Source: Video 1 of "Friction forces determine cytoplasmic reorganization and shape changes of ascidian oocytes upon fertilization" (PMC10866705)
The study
The authors film living oocytes of the ascidian Phallusia mammillata before and after fertilization, and test how the actomyosin cortex and the mitochondria-rich layer beneath it (the myoplasm) relate to the shape of the cell and the organization of its cytoplasm.

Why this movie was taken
It is the basic description of whole-cell shape in one example oocyte, related to Fig. 1. No drug treatment is named. Single panel, brightfield, greyscale, no fluorescent marker. Methods: oocytes have the chorion removed, sit in transparent microwells and are kept at 16 °C. Frames 16 s apart; scale bar 30 µm. The first frame is labelled "Unfert." (unfertilized) with no clock; later a clock is printed, apparently min:s from fertilization, reading 15:12 in the last frame. Printed stage labels use "CP", the contraction pole, a region at the vegetal pole where maternal mRNAs collect. The image has been rotated, leaving black corners. Which side is the animal or vegetal pole is not labelled in the frames seen.

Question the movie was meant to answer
Does the outline of the oocyte change after fertilization, and if so where, when and for how long?

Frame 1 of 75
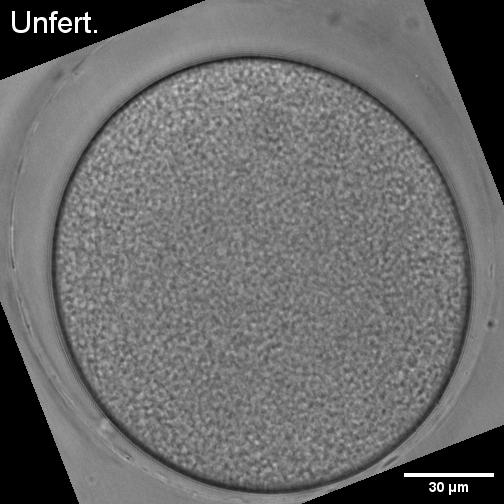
This is a single *Phallusia* egg waiting for sperm, and its cortex is in mechanical balance. The outline is smooth and nearly round, about 140 µm across and very slightly longer in one axis, with no bulge, furrow or flattened pole. Tension in the thin actomyosin cortex is therefore probably close to uniform, balanced by cytoplasmic pressure, although a still outline cannot measure it.

Granules, probably mostly yolk, pack the cytoplasm and scatter the transmitted light. No germinal vesicle is visible, as expected for a mature ascidian oocyte, which is known to arrest in metaphase of meiosis I with a small spindle at the animal cortex. The spindle is not resolved here. Other work places the mitochondria-rich myoplasm beneath the cortex, mainly in the vegetal half, but without a marker I cannot separate it from the yolk or assign the poles.

In ascidians, sperm entry sets off calcium waves that restart meiosis and trigger an actomyosin contraction. Cortical flow toward the vegetal side carries myoplasm and maternal mRNAs to the contraction pole, helping to set up the embryo's axes. With the chorion removed, the film can test whether that reorganization deforms the whole cell, and where, when and for how long. This frame is the baseline.

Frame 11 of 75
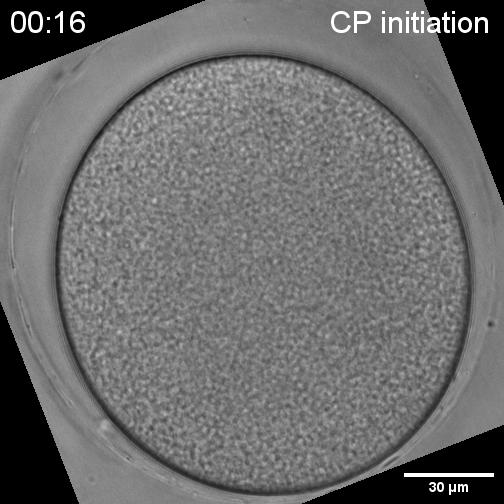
The egg is just leaving its resting state: the cortex has probably begun to contract, but it has barely deformed the cell. Through the unfertilized period its length and girth stay constant to about 0.2 µm, which supports the view of a cortex in balance. Then, at 00:16, the egg becomes about 1 µm longer along its existing long axis and slightly less than 1 µm narrower across it. The step is small but well beyond the earlier variation, and granules toward one end of that axis have also drifted up to 1 µm outward while those at the flanks stay put.

Lengthening with narrowing fits a tension rise around the girth, which squeezes incompressible cytoplasm toward the ends. In ascidians, the calcium wave after sperm entry activates cortical myosin, a likely cause here, though a small tilt of the egg could contribute. The label marks contraction pole initiation, yet no bulge or furrow is visible, so the long axis is only a candidate animal–vegetal axis. Sperm entry itself is not seen.

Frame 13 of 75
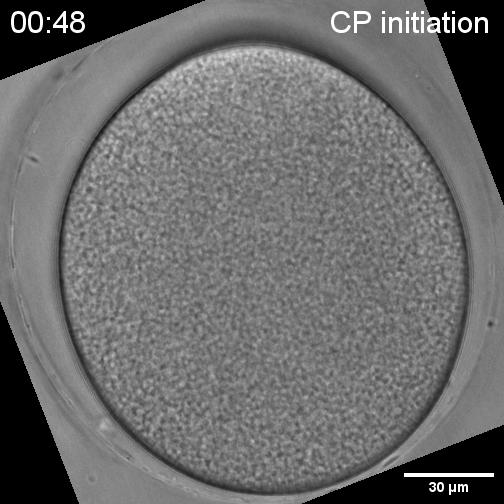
The egg is now clearly deforming, and its interior is streaming. Since 00:16 it has lengthened by about 4 µm and narrowed across the girth by nearly 2 µm, mostly in the last 16 s, so contraction is accelerating. Granules along the long axis move toward the advancing end by about 2 µm in the first 16 s and 4 µm in the next, while flank granules hardly move and those in the trailing half turn inward to join the stream. A simple tilt would not produce this converging pattern.

The outline deforms unevenly. One end pushes outward and its shoulders flatten into a blunter cone, while the opposite end stays rounded. That end lies close to the well wall, which may hold it in place, but the tapering shoulders suggest a real difference in cortical mechanics.

In ascidians, cortical actomyosin contracts toward the vegetal pole after fertilization (PMC8884010). Cortex sweeping one way would drive a return stream along the axis the other way, so the advancing end is probably the animal pole, its cortex thinning and yielding to pressure. Alternatively, it could be the vegetal pole beginning to bulge. Which end later forms the contraction pole should decide this; cortical flow itself is unseen without a marker.

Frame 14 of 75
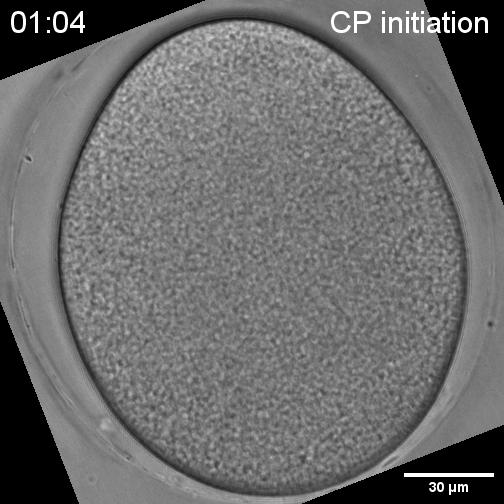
The egg is now elongating quickly, pushing one end outward faster than at any earlier step: it lengthens by about 8 µm in 16 s, to roughly 160 µm. Nearly all the advance is at the leading end, whose cap narrows into a pear-like taper and leans to one side. One shoulder moves outward while the other barely shifts, so the cortex yields unevenly.

The widest girth hardly changes, so my simple girth-squeeze explanation is incomplete. The opposite half tapers slightly more, and probably some narrowing lies outside the imaged plane, since cell volume should be nearly constant over seconds.

Myosin contraction that moves toward one pole would raise tension there and drive cytoplasm into the weaker cortex left behind. This favours the leading end as animal, given the animal-to-vegetal contraction known in ascidians. Most granules now rearrange too much between frames to be followed, so the axial stream seen just before can be neither confirmed nor excluded here. No contraction-pole bulge is visible yet, so polarity remains provisional.

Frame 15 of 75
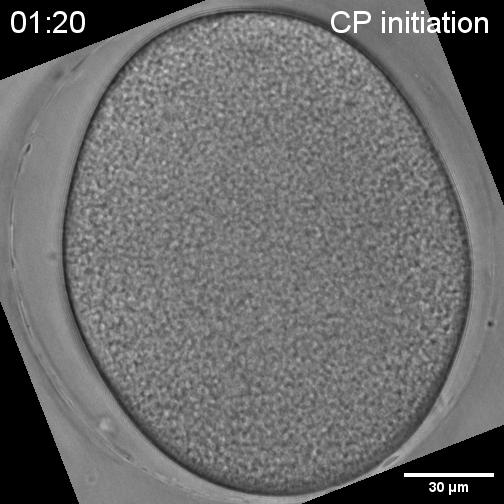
The egg is still elongating but far more slowly, and the deformation now reaches its trailing half. The leading cap advances only about 2 µm, a small fraction of the previous step, bringing the cell to roughly 162 µm. Its shoulders fill out, so the earlier pear-like taper softens. Meanwhile one flank of the trailing half flattens and moves inward by about 3 µm.

The widest girth again stays near 136 µm. Both its sides shift the same way by 1–2 µm, so a small sideways shift or tilt explains part of the flank's movement. The lower flank moves more than that, which points to real local narrowing.

Contraction is probably travelling away from the leading end: tightening cortex squeezes the trailing half while pressure rounds out the cortex left behind. This modestly supports the leading end as animal and the trailing end as vegetal. No contraction-pole bulge is visible yet to confirm it, and the granules still rearrange too fast to show any stream.

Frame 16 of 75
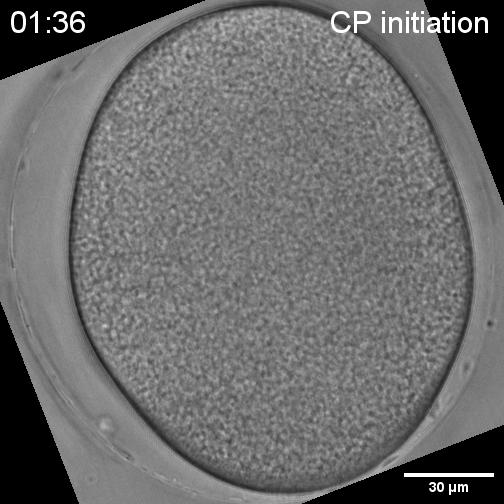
The egg's trailing half is now constricting into a cone, so contraction appears concentrated there. One flank moves inward by about 3 µm and becomes almost straight, while the cortex just above it moves about 2 µm, part of it a sideways shift of the whole cell, and now bends as a distinct shoulder. The opposite flank also straightens, though less. The gap to the well wall widens along the flank that moves most, so wall pressure there cannot explain it.

A flattened flank meeting a curved shoulder suggests a tension boundary: strongly contracting cortex beyond it, slacker cortex behind. This fits actomyosin gathering toward the trailing, probably vegetal, end and strengthens the case for a travelling contraction, although cortical flow itself remains unseen.

Displaced cytoplasm probably feeds the leading cap, which advances about 1 µm more. The trailing tip retreats by nearly as much, so true elongation is under 1 µm and the stretch is close to its limit. The girth narrows by 1–1.5 µm. No contraction-pole bulge has formed.

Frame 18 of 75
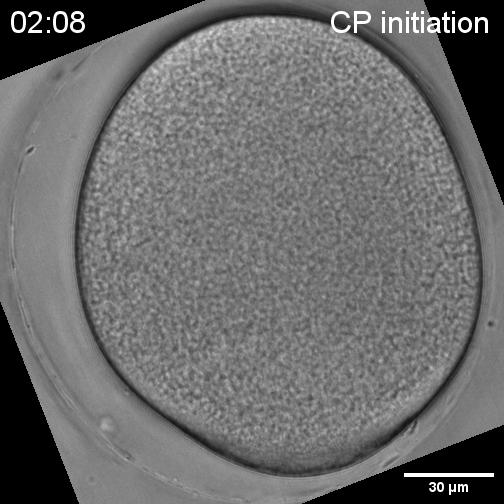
The egg has passed its peak elongation and is gathering its trailing end into a blunt, cone-like tip, probably the first stage of the contraction pole. It shortens from about 163 to 154 µm in 32 s, in two steps: the leading cap first pulls back about 5 µm, then the trailing tip retreats about 4 µm while the cap recovers slightly. The trailing flanks straighten further between rounded shoulders, and one turns faintly concave beside the tip.

Myosin contraction converging there would explain this local tightening. A smooth, granule-poor band now lines the tip, possibly yolk-excluding myoplasm collecting beneath the cortex, although edge refraction could exaggerate it. Together these features strengthen the case that the trailing end is vegetal.

The leading cap recoils, probably because the squeeze that stretched it is relaxing. The girth stays near 136 µm, so the displaced volume probably goes out of plane, or the egg has tilted.

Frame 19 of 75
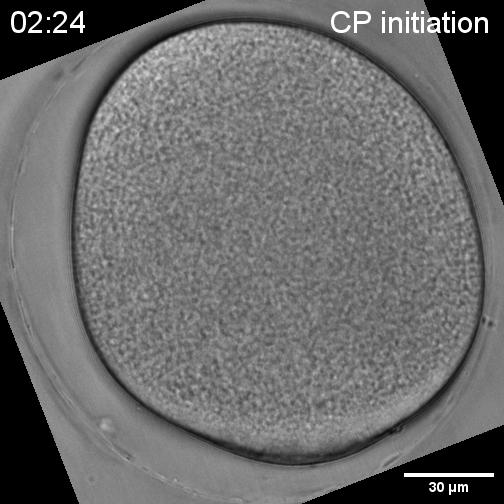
The egg is rounding up along its long axis while contraction draws in its trailing end. It shortens from about 154 to 147 µm in 16 s: the trailing tip retreats about 4 µm and the leading cap about 2 µm. The girth now widens by roughly 2 µm, so some of the displaced cytoplasm is returning to the sides within the imaged plane.

The tip broadens from a cone into a low, wide cap, and its smooth, granule-poor band becomes wider and clearer. This strengthens the idea that yolk-excluding myoplasm is gathering under the probable vegetal cortex, though the change in edge curvature may contribute.

The leading half relaxes unevenly: one shoulder swells outward by about 5 µm while the opposite flank flattens inward. In-plane rotation should swing the tip the opposite way, which it does not do, so cortical tension probably differs between the two sides. An out-of-plane tilt remains possible. No distinct contraction-pole bulge has formed.

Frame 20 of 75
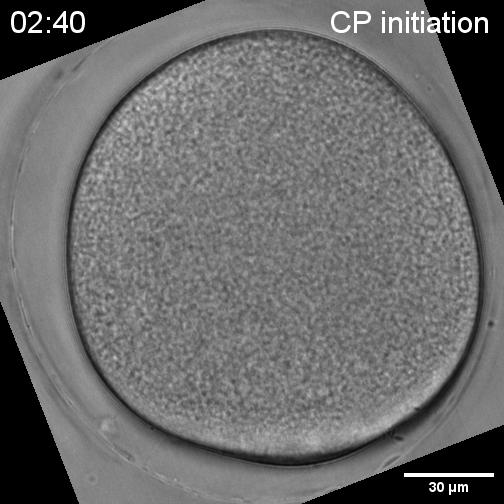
The egg is losing its stretched shape unevenly: its leading, probably animal, half pulls in while the trailing tip stays in place. Length falls only another 3 µm or so, to about 145 µm, nearly all from the leading cap. The broad shoulder beside the cap retracts by roughly 8 µm, so its bulge was transient. The girth stays near 138 µm, while the flank below that shoulder rounds outward by a few micrometres, suggesting that some cytoplasm moves there as the cap's cortex regains tension or the squeeze that stretched it relaxes.

The trailing cap now looks lopsided. Its granule-poor band thickens and extends along the flank opposite the outward-moving one, where the outline is flat to slightly concave. Contraction and myoplasm may therefore be gathering off the long axis. Partial rolling of the egg could also shift both the flank and the band, although the lowest point of the tip barely moves. No discrete contraction-pole bulge has formed.

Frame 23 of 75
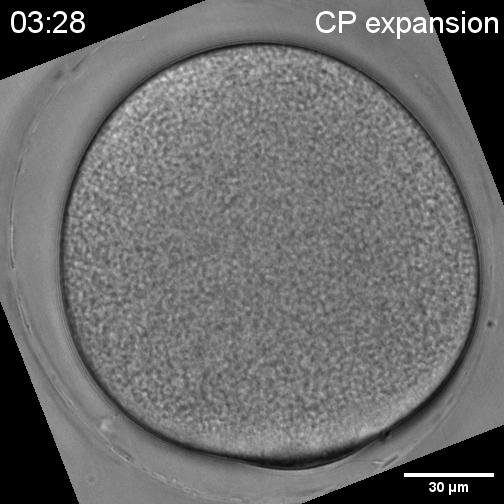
The egg has nearly finished rounding up, its interior stream reverses, and its deformation narrows to a low bump at the trailing end, probably the emerging contraction pole. Length falls from about 145 to 142 µm while the girth widens by about 1 µm, mainly as one flank swells outward. The leading cap pulls back 3–4 µm, mostly between 02:56 and 03:12, so tension across most of the cortex is probably evening out again.

The granules first creep toward the leading end by about 1 µm, then turn, and by 03:12–03:28 those on the axis move nearly 3 µm in 16 s toward the trailing end, well ahead of the flank granules. This is the opposite of the stream seen when contraction began, so the vegetalward pull of the cortex has probably ended and the cortex is relaxing back.

The trailing tip retreats about 1 µm, then advances about 2 µm as the label changes to expansion. Slight bends in the outline now flank a cap roughly 50 µm wide, so a real local bulge is likely, and this supports the trailing end as vegetal. The bulge grows as the rest of the cell relaxes. Cortex and myoplasm packed there may be buckling outward, or the returning cytoplasm may be pushing out a ring-bounded cap; brightfield cannot separate these.

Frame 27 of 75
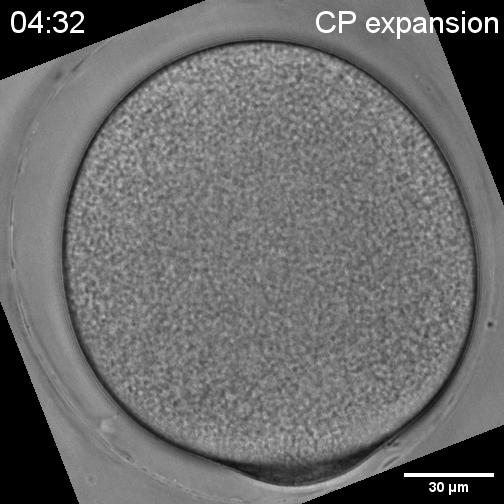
The egg is now building a discrete contraction pole: a local bulge grows outward at the trailing end, which is therefore very probably vegetal. The tip advances steadily by about 1–1.5 µm per 16 s, about 5 µm in all, while the opposite cap moves less than 1 µm, so this is real outgrowth, not whole-cell shift. Yolk granules along the axis stream vegetalward by about 6 µm, keeping pace with the tip, while those at the flanks and near the animal cap hardly move. Concave shoulders deepen around a cap roughly 50 µm wide. The girth narrows by 1–2 µm, but such a small bulge needs under 1% of the cell's volume.

This slow, confined growth contrasts with the earlier rapid whole-cell stretch, suggesting a separate mechanical step. A dark, granule-free lens fills the bulge, probably gathered myoplasm together with actin-rich cortex, though its curved edge also darkens it by refraction. The paler band above it becomes granular again, so it was not simply myoplasm. Compression of this layer could buckle it outward; pressure from the returning cytoplasm on a softer cortex remains possible.

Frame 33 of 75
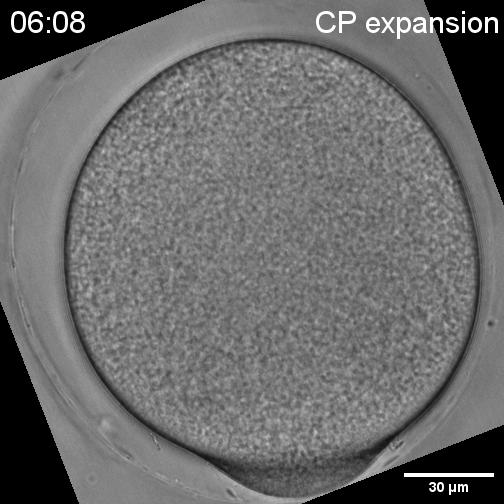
The egg keeps building its contraction pole, but more slowly: the vegetal tip advances about 4 µm in 96 s, roughly half its earlier rate, with most of the gain coming early. The opposite cap stays put and the girth is unchanged apart from a small sideways shift, so the rest of the outline holds its shape while only this pole deforms. The bulge's base widens from about 50 to 60 µm, and its concave shoulders sharpen.

The granule-poor lens thickens from about 7 to 12 µm, while its upper boundary stays nearly in place. It now shows a fine texture of its own, which makes refraction alone a poor explanation and strengthens the case for gathered myoplasm. The yolk is not still, however: granules on the axis move 5–6 µm toward the pole, as far as the tip advances, while flank granules do not. Cytoplasm flowing into the vegetal end therefore accompanies the growth, and pressure on a soft cortex cannot be ruled out. A compressed myoplasm layer buckling outward remains plausible. In an egg from the same study with labelled mitochondria, folds in this layer are already present when the bulge grows and draw together within it, although no fold is resolved here.

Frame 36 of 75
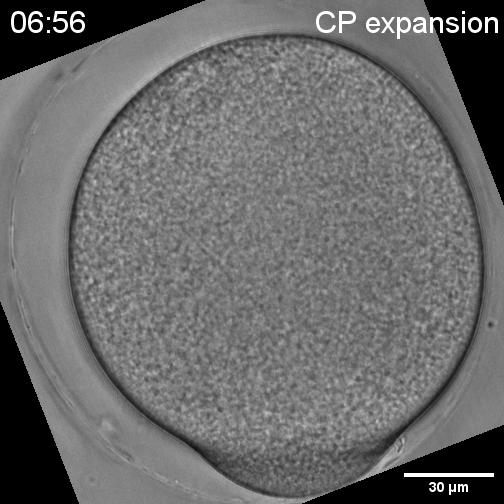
The egg is still enlarging its contraction pole, but the growth now shows as the surrounding cortex drawing back from a nearly stationary tip. The animal cap moves about 2 µm away from it, mainly in the first 32 s, so the cell lengthens from about 153 to 155 µm. The vegetal tip is close to the well wall and may press on it. This is not simply the body being lifted off the wall, because axial yolk moves the other way, about 3 µm toward the pole, while flank granules move about 1 µm toward the animal side. Cytoplasm is thus still circulating slowly, down the axis and back along the sides. The egg also drifts sideways by 1–2 µm, while its girth hardly changes.

The bulge is truly taller, because its concave shoulders retreat 3–4 µm from the tip and its base spreads toward 65 µm. The layer inside thickens to about 15 µm, consistent with more myoplasm gathering there. Its upper boundary blurs and granular texture now reaches well into the bulge. Granules just above the layer move 1–2 µm into it, so some yolk is probably entering. Inflow and buckling may act together, and brightfield cannot rank them.

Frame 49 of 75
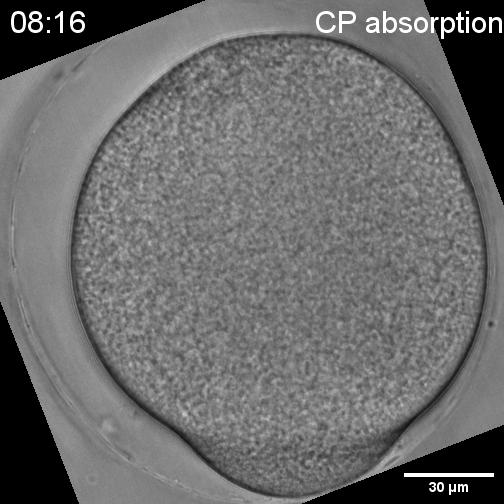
The egg is at the turning point where the contraction pole stops growing outward and begins to merge back into the cell. Only 80 s pass on the printed clock, and the vegetal tip and overall length (about 155 µm) barely move. The bulge instead spreads sideways: its base widens from about 65 to 75–80 µm, and its concave shoulders become broader and shallower. The finer-textured layer inside deepens to nearly 20 µm, and its boundary with the yolk fades. The pole is therefore not yet shrinking; its sharp edge is relaxing, probably as cortical tension around its rim falls or the packed myoplasm spreads. The well wall may also limit the tip.

Meanwhile one flank of the animal half flattens progressively, moving in by a few micrometres. A sideways drift of about 1 µm explains only part of this. Renewed local cortical tension is possible, perhaps linked to meiosis restarting at the animal cortex, but no polar body is visible and a slight roll could contribute.

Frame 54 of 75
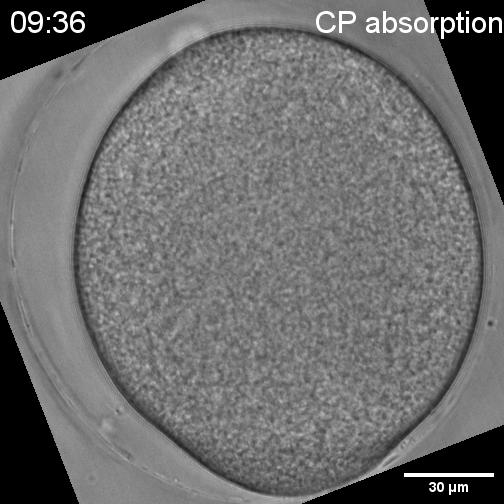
The egg is absorbing its contraction pole by smoothing it into the cell body, not by pulling the tip back. The tip stays within about 1 µm while the concave shoulders shallow steadily and become nearly straight, leaving a broad cone. Yolk granules on the axis move 3–4 µm toward the pole, coarse granules reach further into it, and the finer-textured layer fades toward a rim. Relaxing tension around the base with yolk moving in fits this; myoplasm may also be spreading.

A second, faster change occurs in the last 16 s: the animal cap rises 1–2 µm and rounds, while the girth narrows by about 1.5 µm. A darker patch had appeared beneath the flattened flank by 09:04–09:20, and now a pale, round body about 10 µm across sits just outside it. It is probably the first polar body, which would link the flattening to meiotic exit and confirm the animal pole. In the study's solvent-control egg, a similar body emerges from a similarly flattened flank opposite the contraction pole. A drifting particle remains possible, since its release is not resolved here.

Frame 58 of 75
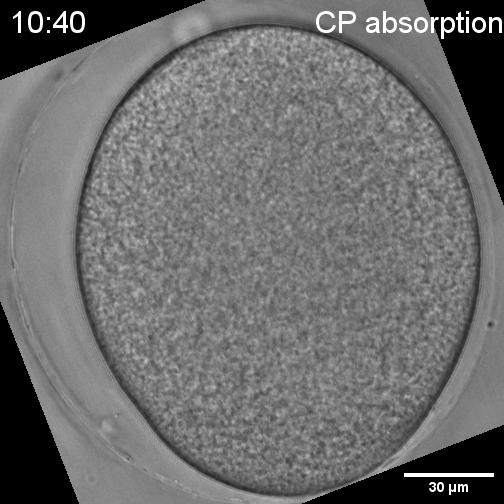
The egg has nearly finished absorbing its contraction pole, and this phase still works by filling out the flanks rather than withdrawing the tip. The vegetal tip stays in place while the straight shoulders bow outward by about 2 µm, turning the broad cone into a smooth, narrower end of an egg-shaped cell. Axial yolk moves about 5 µm vegetalward, fastest in the first 32 s, and coarse granules now reach almost to the tip. The finer-textured layer is only a thin rim, so inflowing yolk has probably displaced or mixed into it, while some myoplasm may have spread along the cortex.

The cell does not round up: it is stretching again. It lengthens by about 2 µm, to roughly 158 µm, as the animal cap rises, and narrows by 1.5–2 µm, mostly in the first 16 s. Tension around the girth has therefore probably risen rather than merely persisted, perhaps with help from the well wall.

The pale body stays beside the animal cap throughout, which favours an attached polar body over a drifting particle, although its blurred, out-of-focus image hides any connection.

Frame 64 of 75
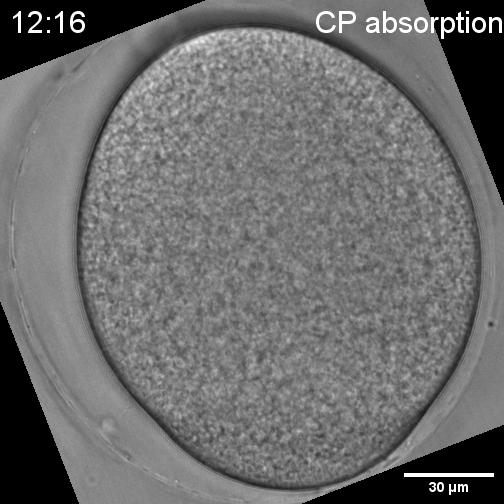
The egg creeps longer until about 12:00, then changes shape abruptly, and its interior suggests that a second cortical contraction has begun. From 10:40 to 12:00 the animal cap rises about 2 µm and the girth narrows by nearly 1 µm, reaching almost the slenderness of the first stretch. From about 11:28 axial granules start moving toward the animal pole, and by 11:44–12:16 they cover 3–4 µm per 16 s while flank granules hardly move and those in the vegetal half turn inward to join them. This is the same pattern that opened the first contraction, when the cortex probably swept vegetalward and cytoplasm returned along the axis.

In the last 16 s the vegetal tip retreats slightly, by under 1 µm, the cap drops about 1 µm, and the cell shortens by about 2 µm. Its vegetal flanks look straighter again, against the earlier trend of filling out. A broad dark shadow appears outside the animal cap at the same moment, so some tilt or change of focus may contribute, but tilt alone would not make the granules converge.

The pale body dims from about 11:28 and is only faintly visible beside the cap at 12:16, probably defocused. Granules still reach nearly to the vegetal tip, so no new thick layer is gathering there.

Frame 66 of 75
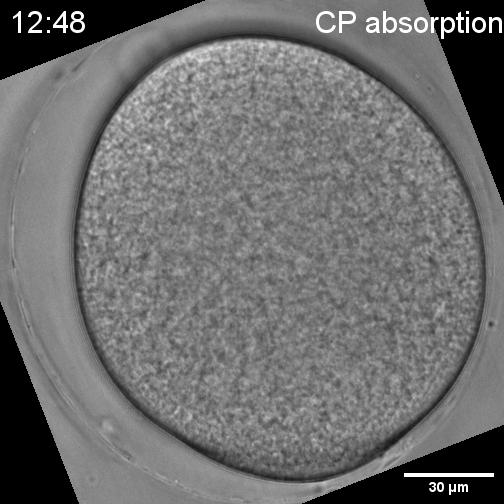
The egg shortens and widens as a second, weaker cortical contraction probably draws toward the vegetal pole. Length falls from about 155 to 149 µm, roughly 4 µm in the first 16 s and 2–3 µm in the next, with the animal cap dropping 3–4 µm and the vegetal tip retreating about 3 µm. The girth widens by 2–3 µm, close to what constant volume requires. Axial granules keep streaming animalward, at first by about 3 µm in 16 s and then more slowly, while flank granules stay put or move slightly vegetalward. A tilt alone would produce neither the widening nor this counterflow.

The vegetal flanks swell outward at shoulder level, while the cortex nearer the tip moves inward and stays flat to faintly concave around a low, broad cap. The sequence resembles the end of the first stretch, when the vegetal end formed a cone and was pulled in. In an egg from the same study with labelled actin and myosin, both gather again at the vegetal cortex and thin at the animal cortex as the cell rounds at this stage, which supports renewed contraction here, although this egg carries no marker. Repeated calcium waves are known in activated ascidian eggs (PMC4400597) and could be the trigger.

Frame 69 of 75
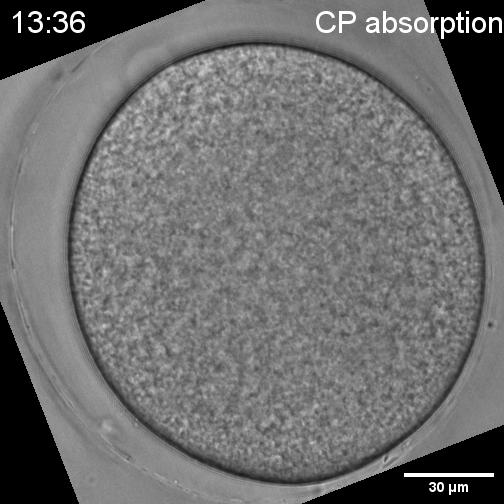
The egg is recovering from its second contraction: the vegetal cortex smooths into the rest of the cell, leaving no distinct contraction pole. The flat to faintly concave flanks around the tip bow outward progressively, mostly by 13:20, and now form a nearly continuous curve. The animal cap drops nearly 3 µm, while the tip holds and then advances about 1 µm. Length falls to roughly 147 µm and girth widens by about 2 µm, mostly on one side.

The interior stream also turns round: axial granules, which had been moving animalward, now move vegetalward by about 0.7 µm and then 1–2 µm per 16 s, ahead of the flanks. The same reversal followed the first contraction, so the cortex has probably stopped pulling vegetalward and is relaxing back, letting cytoplasmic pressure round the flanks. The dark shadow beyond the animal cap also fades, so some change in tilt or edge focus may contribute.

Granules reach almost to the vegetal edge, with no thick myoplasm cap visible; the myoplasm has probably spread thinly, but brightfield cannot show where. The pale body remains faintly visible against the animal shoulder, a little further down the flank than before, which favours an attached polar body.

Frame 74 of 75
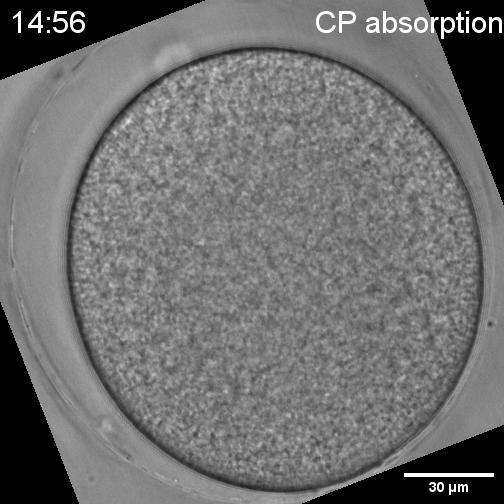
The egg keeps a smooth, slightly oval outline, but its interior has not come to rest: cytoplasm is still streaming back toward the vegetal pole. Axial granules move about 2 µm per 16 s until roughly 14:24, nearly 9 µm in all, then almost stop by 14:56, while flank granules move only about 1 µm. The vegetal edge advances by about 2.5 µm and the animal cap retreats by about 2 µm. A drift of the whole cell would carry flanks and axis together, so this is mostly a return flow after the second contraction, probably as the cortex relaxes back toward the animal side. Unlike the first time, no concave shoulders or contraction-pole bulge return.

Length stays near 148 µm and girth near 139 µm, only about 2 µm longer than before fertilization, so shape recovery is nearly complete. The remaining difference may reflect residual cortical anisotropy or contact with the well wall.

The pale body, about 10–12 µm across, sharpens against the animal shoulder from 14:24 onward. Its persistence at nearly the same place strengthens the case for an attached first polar body, and so for this end being animal, although its attachment is still unresolved.

